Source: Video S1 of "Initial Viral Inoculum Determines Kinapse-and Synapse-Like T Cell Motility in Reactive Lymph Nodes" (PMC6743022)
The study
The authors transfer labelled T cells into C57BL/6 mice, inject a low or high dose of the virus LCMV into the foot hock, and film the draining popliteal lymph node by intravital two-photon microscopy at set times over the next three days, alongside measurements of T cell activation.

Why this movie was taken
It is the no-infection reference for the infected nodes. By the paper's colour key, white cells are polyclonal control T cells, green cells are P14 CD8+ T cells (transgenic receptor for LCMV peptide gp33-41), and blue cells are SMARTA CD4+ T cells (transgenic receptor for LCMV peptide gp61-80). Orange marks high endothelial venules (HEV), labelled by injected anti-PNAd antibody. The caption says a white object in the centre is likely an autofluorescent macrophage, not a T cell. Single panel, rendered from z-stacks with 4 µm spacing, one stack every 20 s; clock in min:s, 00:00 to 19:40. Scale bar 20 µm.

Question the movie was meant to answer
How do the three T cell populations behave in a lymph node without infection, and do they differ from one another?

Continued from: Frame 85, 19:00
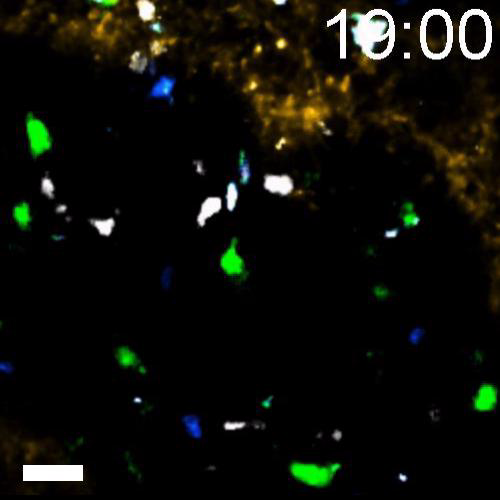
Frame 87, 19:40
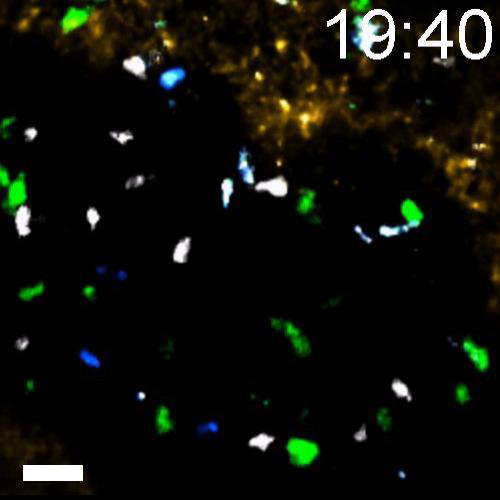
The T cells end as they began, searching in stop-and-go fashion without antigen. A deep P14 cell, rounded with a narrow tail at 19:00, stretches and apparently runs about 33 µm away from that tail in 40 s, as expected when contraction at the rear drives a polarised cell forward. Another P14 cell first elongates almost in place, then advances about 12 µm, suggesting that it builds a front before it travels.

A polyclonal cell leaves the macrophage and apparently moves about 16 µm deeper, so that contact did not hold it. Near the venules, a SMARTA cell shifts only 3–4 µm and a polyclonal neighbour stays put for the last 20 s. A deep SMARTA cell, still until 19:20, flattens and edges about 5 µm.

Across the movie, all three populations included runs, pauses and brief contacts, with no clear difference by eye. The exception to brevity is a P14 cell, or a succession of them, found within about 7 µm of one end of a second branched autofluorescent body in every stack. It repeatedly stretches, draws off slightly and comes back, so it is probably alive and held or returning locally. Subtle differences in speed or confinement would need three-dimensional tracking, because crowding and depth shifts confuse cell identities.

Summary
Naive T cells are known from other work to enter lymph nodes through PNAd-bearing venules, then crawl along CCR7-ligand-rich stroma, briefly sampling dendritic cells. In this uninfected node, polyclonal, P14 and SMARTA cells were already dispersed and crawling beside the venules by 00:40. Individual cells alternated rounded pauses with elongated runs, often 8–12 µm per 20 s, and took opposite paths through the same tissue (02:00). Long runs appeared in all three populations by 07:40, beside cells that scarcely moved. Polyclonal cells gathered at 04:20 and dispersed by 05:00, and a column of mixed cells at 11:20 broke up by 12:20. Most contacts dissolved within a minute or two, but a P14 signal stayed beside an autofluorescent body throughout. Cells travelled both toward and away from the venules, but no crossing could be confirmed. From about 15:20 the middle of the parenchyma emptied of all three populations, probably partly by a depth shift. By 19:40 the cells were still searching. This suggests that stromal cues and each cell's own polarity cycle, rather than agonist antigen, sustain motility.

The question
Without infection, all three populations show the same stop-and-go migration with brief contacts, and I see no consistent difference between them. Approximate projected steps have medians of about 5.3 (polyclonal), 4.8 (P14) and 4.4 µm (SMARTA) per 20 s, with broad overlap, in the range of the >10 µm/min reported for T cells in lymph nodes (PMC4865483). The same measure gives only about 1 µm for P14 and SMARTA cells in the paper's 48 h high-dose movie, so arrest would have been detectable. Two neighbouring SMARTA cells behaving oppositely at 08:40 show that a shared receptor does not fix pace. The movie answers the first half clearly, but the comparison only partly. It is one node, with few SMARTA cells, overlapping cells, depth shifts and repeated SMARTA, polyclonal and PNAd images (03:40, 05:20, 08:00, 16:00, 18:20). The small ranking of the medians should not be trusted without three-dimensional tracks from several mice.

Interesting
1. A P14 cell lies within about 7 µm of one end of a branched autofluorescent body in every stack, from 00:00 to 19:40, stretching, drawing off (08:20, 12:00) and returning. The changing shape argues against a dead cell or fixed autofluorescence. It could be one cell held by a phagocyte or self-ligand, or successive visitors, since other P14 cells pass there at 02:40–03:20. I am confident of the occupancy, but less so of the identity. Photoconverting that cell, adding a calcium reporter and labelling macrophages would separate these.

2. A P14 cell moved about 40 µm along the PNAd signal by 16:20 without turning into the parenchyma. It may patrol the perivascular space, crawl inside the vessel or pass above or below it. T cells average about 5 µm/min inside the perivascular channel (PMC9715433), whereas this cell made about 11 and then over 20 µm/min, which weakens the first option. I have moderate confidence in the path and little in the side of the wall. Finer z-steps with labelled basement membrane, plus L-selectin blockade to stop new entry, would test this.

3. T cells of mixed specificity lined up below the macrophage at 11:20, over roughly 45 µm. They may share a stromal strand, though chance is possible and my confidence is low. Imaging in reticular-cell reporter mice, compared with randomised positions, would decide.

